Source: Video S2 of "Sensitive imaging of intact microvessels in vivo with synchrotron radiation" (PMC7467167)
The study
The authors develop MCXI, which records a sequence of X-ray projections while contrast agent passes through a living animal, then analyses how intensity at each pixel varies over time, to try to separate agent flow from tissue motion and noise. Most recordings use synchrotron X-rays.

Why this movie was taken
It is the raw, unprocessed sequence from the test with a laboratory micro-focus X-ray tube (tungsten target, 80 kV, 500 µA) instead of the synchrotron. An anaesthetised adult male ICR mouse receives iodine contrast agent through the external carotid artery into the internal carotid artery; the target is the middle cerebral artery territory. Single panel, greyscale transmission image, no fluorescent marker; iodine absorbs X-rays, so it should darken the places it fills. The animal may move with breathing and tremor. Acquired at 5 frames per second, 200 ms exposure, effective detector pixel 26 µm. No clock or scale bar in the frames; whether the file holds every acquired frame is not stated.

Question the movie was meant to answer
In raw tube-source projections, what changes in intensity or position during the recording, where and when, and which structures can be made out?

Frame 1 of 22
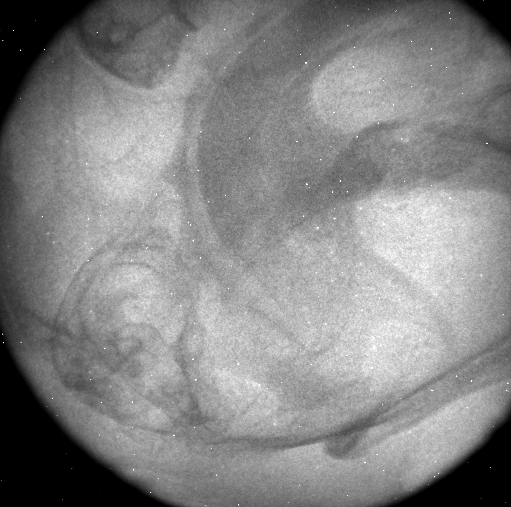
The system is the arterial supply of one side of the brain in an anaesthetised mouse. The internal carotid artery enters through the skull base and feeds the circle of Willis, from which the middle cerebral artery branches over the lateral forebrain. Its smaller branches distribute blood to cortex and deeper tissue, and veins drain it. Blood and brain absorb X-rays almost equally, so these vessels are normally hidden. Iodine delivered through the external carotid into the internal carotid should darken whatever lumens it fills, then fade as unlabelled blood washes it out. The experiment asks whether a weak laboratory tube can register that passage while breathing and tremor shift the head.

At this moment the skull dominates the absorption. Nested curved walls at one end of the head probably belong to the ear capsule and its bulla, while the long dense line running from them is probably a bony margin of the skull. The broad dark curved mass in the close-up may be overlapping jaw or skull bone, with soft tissue. I can make out no branching, tapering tree that would identify a filled middle cerebral artery. Iodine may not have arrived, or may be too faint beneath bone and photon noise; one frame cannot distinguish these, or show flow or motion.

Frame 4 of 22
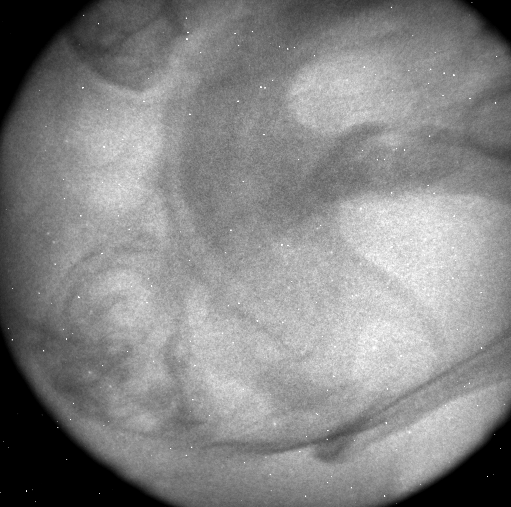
The mouse's head moves, and no artery fills. The anatomy holds nearly still at first, shifts slightly, then jumps sideways within about one frame, probably some 200 ms if no frames were dropped. The ear-region walls, the broad dark mass and the long bony margin all shift the same way, with a slight drift across that direction. The fine ear-capsule walls blur together, as expected if they moved during the exposure.

The dark mass travels roughly one and a half times as far as the knob on the bony margin, so this is not a simple slide. The head probably rocks, or the jaw and throat move against the skull. A quiet pause followed by a brief jerk would fit an inspiration under anaesthesia, but tremor or a push from the injection could do the same.

No new branching dark tree appears; brightness changes follow the displaced edges. A trace of iodine could be hidden in the blurred frame, but the still frames before it show no vessel darkening.

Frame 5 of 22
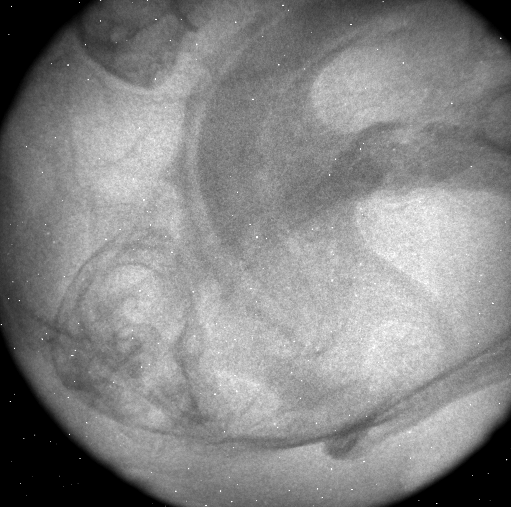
The mouse's head moves again, and it probably recoils from the jerk just before. Within about 200 ms, if no frames were dropped, the dark mass and the lucent spaces beside it move away from the ear-capsule end and return to where they were before the jerk. They again travel roughly one and a half times as far as the knob on the long bony margin. The same unequal motion supports a rocking head, or a jaw and throat sliding against the skull, rather than a simple slide. A jerk and quick recovery would suit an anaesthetised breath, but one cycle cannot rule out tremor.

The ear capsule's nested walls and the curved double edge beside the dark mass sharpen, so the tissue probably moved less during this exposure. Faint thin lines also emerge between the ear capsule and the neighbouring dense rounded structure. Because bone edges sharpen with them, these lines could be sutures or bony ridges and are not evidence of arteries filling. No branching, iodine-darkened tree stands out.

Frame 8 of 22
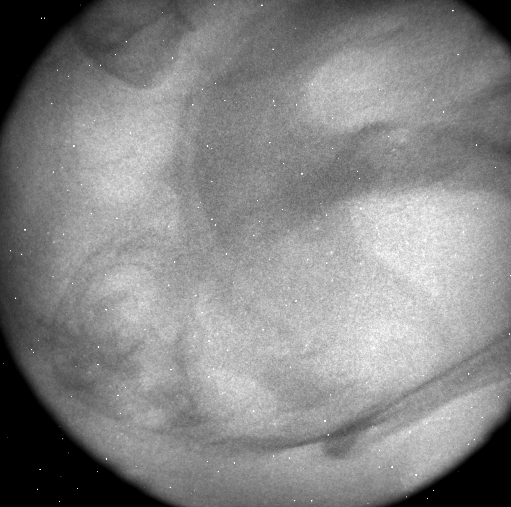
The mouse's head rests, then jerks again, making breathing a more likely cause than random tremor. For about 0.4 s after the recoil the skull stays almost in place, with slight softening at the end. Within the next frame, the dark mass and neighbouring lucent spaces shift back toward the ear-capsule side, again farther than the long bony margin. This repeats the earlier jerk's direction and unequal motion four frames later. If no frames were dropped, that is about 0.8 s, or roughly 75 cycles per minute, plausible for an anaesthetised mouse. Two cycles sampled this coarsely cannot establish a rhythm.

The ear-capsule walls and double edge smear because the tissue moves during the exposure. The thin lines beyond the capsule fade with them, so their visibility follows motion; this neither identifies them as vessels nor shows contrast washing out. No iodine-filled arterial tree emerges, and any weak filling could be lost in the blur.

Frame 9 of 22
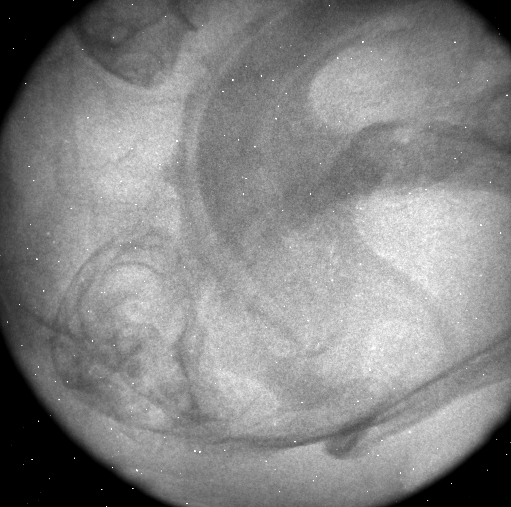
Iodine is probably just entering the carotid tree. Compared with the earlier still frames, a faint thread has darkened from the neck edge of the head, around the ear capsule and up its forward side, with a darker spot beside the capsule. It is too faint to notice in the projection alone, but it follows one continuous vessel-like course and crosses bone edges rather than tracing them. Blood carrying contrast would produce this: the trunk nearest the injected carotid should darken first. No branching middle cerebral tree can be made out yet.

The mouse's head meanwhile recoils and settles, completing a second jerk-and-recovery cycle. The dark mass and its neighbouring lucent spaces move a short way back from the ear-capsule side within one frame. This recoil comes four frames after the last, matching the spacing of the two jerks, about 0.8 s if no frames were dropped. That favours breathing, probably a brief inspiratory tug and a longer pause, but without a respiratory trace it remains an inference. The capsule walls, the double edge and the thin curved lines across the braincase sharpen together, so those lines are not evidence of filling.

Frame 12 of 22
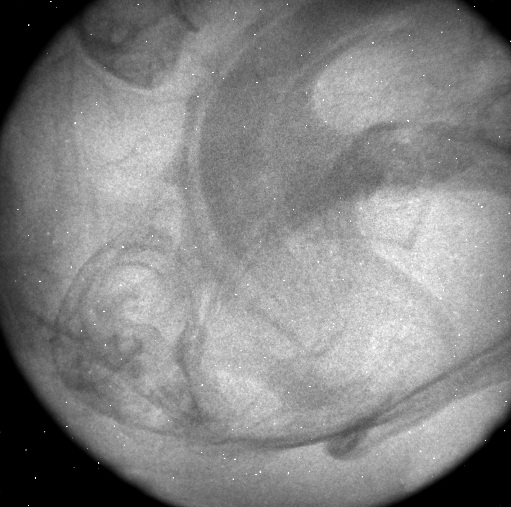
Iodine now fills a long artery. The thread first seen beside the ear capsule extends across the head, and by frame 11 it is one continuous trunk: from the neck edge it loops around the ear capsule, passes the dark spot there, rises in an S-shaped course, then curls over into the sharply bent line in the lucent space between the dark mass and the long bony margin. The bend is faint at frame 10, plain at frame 11 and clear at frame 12. The head barely moves, so deblurring of bone does not explain it. The bent line and the line beside the capsule therefore belong to one path, filling from the neck side onward within about 0.2 to 0.4 s if no frames were dropped. The two dark spots may be places where the vessel runs towards the detector or branches.

The trunk could be the internal carotid continuing into brain arteries, or its pterygopalatine branch. In rats that branch leaves the internal carotid, and dye injected into it stains tissue around the eyes, nose and mouth (PMC3854714). One projection cannot choose between them.

The head does not jerk at frame 12, where a strict four-frame rhythm would predict it, so my 0.8 s breathing estimate is weakened; the next breath may simply be late.

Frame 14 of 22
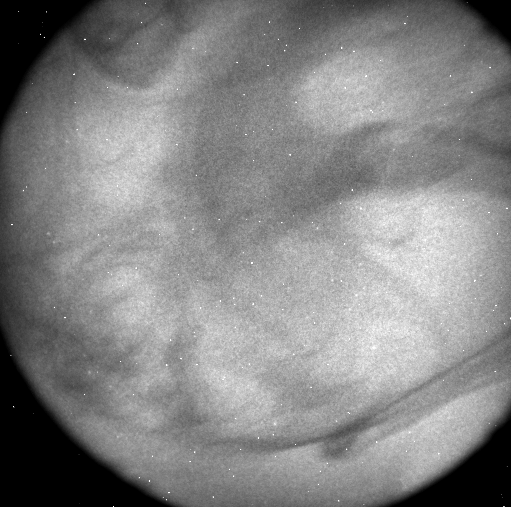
Iodine keeps building in the long trunk and starts to fill a second one. At frame 13 the head is almost still and the bend is clearly darker than at frame 12, so delivery is rising. A separate vessel begins to darken from the same neck-side stem, running on the jaw side of the ear capsule, and by frame 14 it reaches toward the dark mass. It fills a few frames later than the first trunk, which would suit contrast spilling back into the external carotid branches, or a branch with slower inflow; its identity is a guess.

At frame 14 the dark mass and lucent spaces swing toward the ear-capsule side, farther than the bony margin, as in the earlier jerks. This one comes six frames after the last, about 1.2 s if none were dropped, rather than four. Breathing remains plausible, but my 0.8 s spacing was not a fixed period; irregular breaths or an injection-triggered twitch would also fit.

Only a short smudge marks the vessel's bend, displaced with the head. Once the head's shift is allowed for, both trunks are still dark along their courses, so the fading is motion blur rather than washout.

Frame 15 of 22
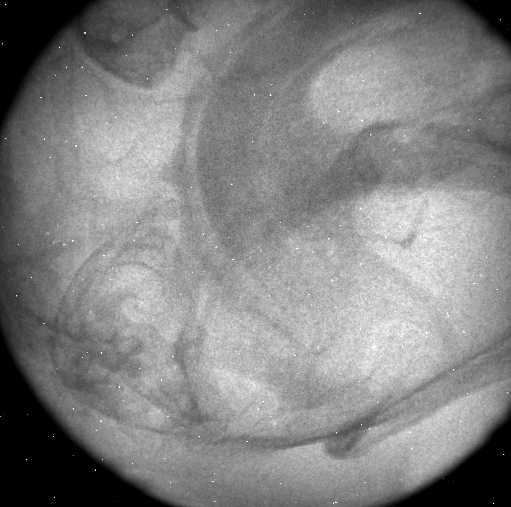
Iodine is spreading through the arterial tree. As the head recoils, the bent line reappears with the same shape and is a little darker than before the jerk, which confirms that motion blur erased it at frame 14. The trunk has now carried contrast from frame 9 to frame 15, about 1.2 s if no frames were dropped, with no sign of clearance. The second trunk, on the jaw side of the ear capsule, is now dark along its length as far as the dark mass. Compared with the still frames before injection, thin branches also begin to show in the area between the trunk and the long bony margin. Downstream vessels filling after the trunk is what continued inflow should produce.

The dark mass and its lucent spaces swing back from the ear-capsule side, again farther than the bony margin. Recovery within one frame matches both earlier jerks, so the movement is stereotyped although its spacing is not; a breath with a variable pause still fits best.

The faint oblique lines that sharpen across the braincase do so along with bone, so only lines that darkened since the still frames before injection count as filled.

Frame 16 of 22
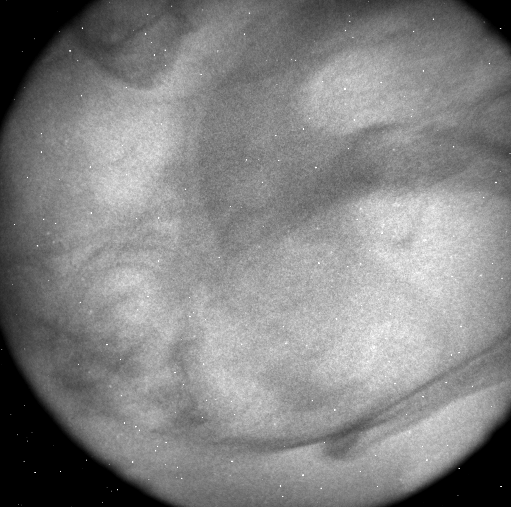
The mouse's head jerks again, only two frames after the last jerk (about 0.4 s if none were dropped), while iodine stays in the arteries. The dark mass and its lucent spaces swing toward the ear-capsule side, slightly farther than the long bony margin and less than in the jerk before. The intervals are now four, six and two frames, so my reading of a breath with a variable pause is weaker. Irregular breathing or gasping remains possible, as do twitches provoked by the injection, although the first jerks preceded visible iodine.

The double edge of the dark mass almost vanishes, while the bony margin and the capsule arcs lying along the motion survive. The tissue therefore moved mainly along one axis during the exposure.

The artery leaves a pale smudge at its bend and a trace of its rising limb, but once the head's shift is allowed for, both trunks remain dark. A thin arc-shaped vessel between the S-shaped trunk and the bony margin starts to show, and the tissue around the bend is slightly darker than before injection. Iodine is therefore probably moving on into smaller vessels, although blur makes this frame weak evidence.

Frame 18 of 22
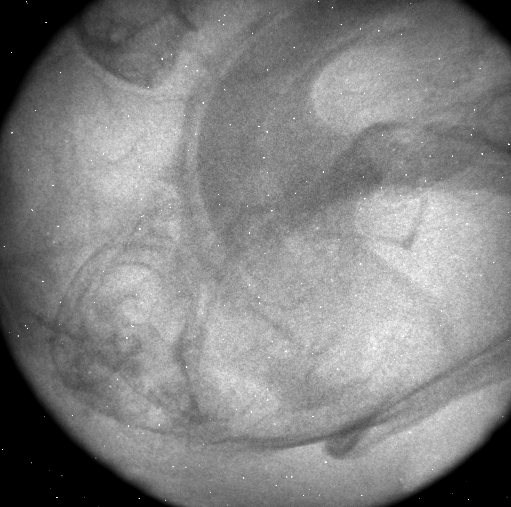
Iodine has reached a branching tree and the tissue around it. With the head still at frame 18, the long trunk's bend is as dark as at frame 15, so its filling has levelled off, about 1.8 s after the first trace at frame 9 if no frames were dropped. Beyond it more vessels now show: the limb from the bend toward the dark mass, forward branches, the arc-shaped vessel below the S-shaped trunk, and thin branches running toward the long bony margin. The arc and a thin line near the bony margin fill late, so they could be distal arteries or early veins; this projection cannot say.

A diffuse darkening has also grown between these vessels, strongest around the bend, while the tissue on the far side of the ear capsule does not change. This patchy blush probably reflects iodine in vessels too small to resolve, supplied by this trunk. Whether that tissue is brain or lies outside the skull is open.

The head moves a little farther toward the ear-capsule side at frame 17, then recoils by frame 18. The event spans two exposures, so my reading of a stereotyped, one-frame jerk was too strong; a longer breath or two close twitches could explain it.

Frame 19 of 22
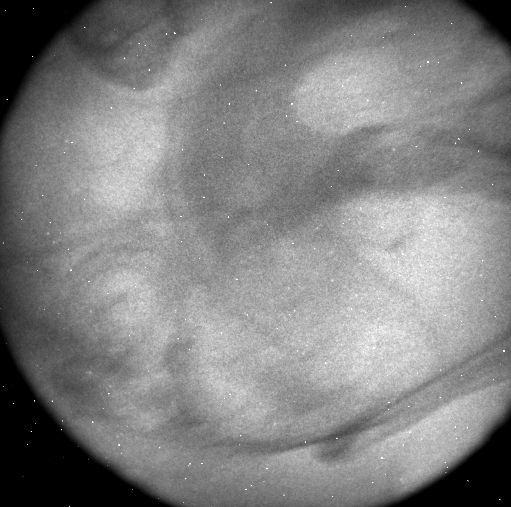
The mouse's head jerks again within a single frame, three frames after the jerk at frame 16 (about 0.6 s if none were dropped). The dark mass and its lucent spaces swing toward the ear-capsule side, roughly one and a half times as far as the knob on the bony margin. Jerks now start at intervals of four, six, two and three frames. The direction is repeatable but timing and size are not, so irregular breathing and twitching both remain possible. The last three are closer together on average and follow iodine's appearance; an irritant effect of the injection is a guess from few events.

The artery survives to the eye only as a short oblique smudge at its bend, but once the head's shift is allowed for, both trunks and the arc-shaped vessel are still dark. The iodine is smeared, not cleared. The smudge moves somewhat farther than the knob and somewhat less than the dark mass. That places the vessel with neither structure clearly: it could lie in mobile tissue beside the jaw or in a brain that rocks with the skull, so its middle cerebral identity stays open.

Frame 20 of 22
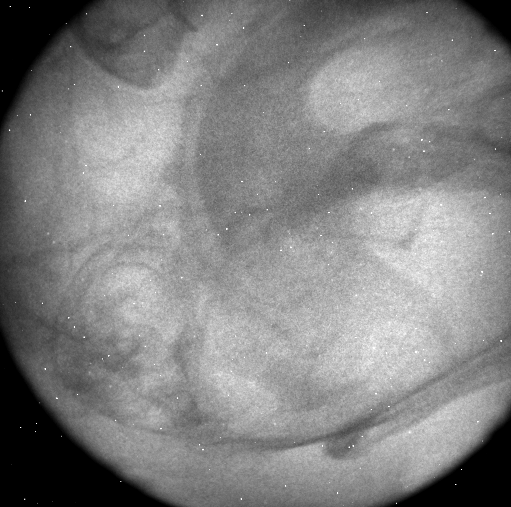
Iodine is still held in the arteries and the tissue blush persists after the head recoils. The short dark bend and its rising limb return in their earlier form, so motion blur again explains the previous smudge. About 2.2 s after the first trace at frame 9, if no frames were dropped, both trunks and the arc-shaped vessel remain filled. The area around the bend stays darker than at frame 18, so iodine is accumulating in small vessels rather than draining. Continued delivery with slow outflow would fit; the slightly paler bend can be put down to remaining blur.

The dark mass and its lucent spaces swing away from the ear-capsule side within one frame, roughly one and a half times as far as the knob on the bony margin. The bend again moves by an intermediate amount, so its motion does not tie it to the jaw or to the skull.

Recovery is not quite complete: the head still sits slightly toward the ear-capsule side and the capsule walls are a little soft. The main return is faster than in the jerk spanning frames 16 to 18, so duration varies as well as timing.

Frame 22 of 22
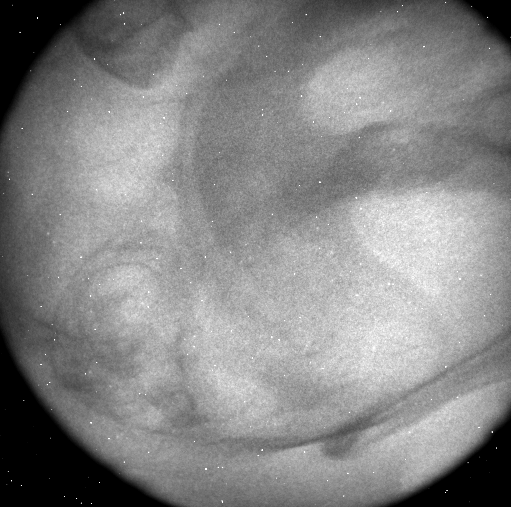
Iodine is at its most widespread at frame 21, about 2.4 s after the first trace at frame 9 if no frames were dropped. With the head nearly still, the long trunk and its bend are as dark as at any time, the second trunk, the arc-shaped vessel and the thin branches toward the bony margin are all filled, and the diffuse darkening around the bend is stronger than before. Iodine is therefore still being delivered, and small vessels are filling faster than they drain. Nothing shows washout.

At frame 22 every vessel and the whole tissue blush are gone together, and brightness is back to its pre-injection level. Blur cannot do this, because the earlier jerks left the bend and the blush in place. Washout cannot plausibly do it either: trunk, branches and small vessels would all have to clear within 200 ms, just after their peak. The head's position and blur closely match frame 8, the jerk before any iodine. Frame 22 is therefore probably a pre-injection frame placed at the end of the file, as appears to happen in another movie of the study. It says nothing about clearance, and should not be counted as another jerk in the sequence.

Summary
The carotid tree carries blood, and injected iodine, from the neck to the brain and head tissues. Flow should darken a lumen while iodine passes and clear it once unlabelled blood follows. Times assume every frame was kept, with frame 1 at zero. Until 1.4 s nothing fills, while the head jerks near 0.6 and 1.4 s and recoils. At 1.6 s (frame 9) a first trace darkens the trunk from the neck edge past the ear capsule. By 2.0 s one continuous artery loops around the capsule, rises in an S and ends in a sharp bend, which keeps darkening until about 2.8 s and then levels off. A second trunk, on the jaw side of the capsule, fills from about 2.4 to 2.8 s. Fine branches, an arc-shaped vessel and a diffuse tissue blush follow and are strongest at 4.0 s (frame 21). Jerks near 2.6, 3.0 and 3.6 s smear the vessels without emptying them. In frame 22 all filling vanishes at once; it is probably a pre-injection frame placed last, so washout is not recorded.

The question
The movie answers most of it. Position: the head jerks at frames 4, 8, 14, 16 to 17 and 19, always toward the ear-capsule side, and the dark mass usually moves about one and a half times as far as the knob on the bony margin. Intensity: iodine progressively darkens two trunks, their branches and the tissue around the bend. To the eye only the bend and the line beside the ear capsule are obvious; the rest emerges by comparison with the still frames before injection. Skull margins, ear-capsule walls and a branching vascular tree can be made out. Which vessels are middle cerebral, and whether any are veins, cannot be told from one projection, and no clearance phase is shown.

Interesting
1. The blush around the bend keeps growing while the trunk's darkness has levelled off. Iodine is probably accumulating in small vessels fed by that trunk, faster than it drains. Confidence in the growth is high, in the cause moderate. A longer recording with a logged injection would show the outflow and give transit times.

2. The long trunk may be the internal carotid leading to brain arteries, or its pterygopalatine branch, which in rats leaves the internal carotid and carries injected dye to tissue around the eyes, nose and mouth (PMC3854714). The bend moves by an amount between the skull knob and the dark mass, so motion does not decide. Confidence in either identity is low. Tying the pterygopalatine artery before injection, or vascular casting with CT, would settle it.

3. Head jerks share a direction, but start at intervals of four, six, two and three frames and differ in size. They come closer together after iodine appears. This could be irregular breathing, or a response to the injection. Confidence is low with five events, and the first two precede visible iodine. Respiratory and muscle recordings with saline controls would separate these.

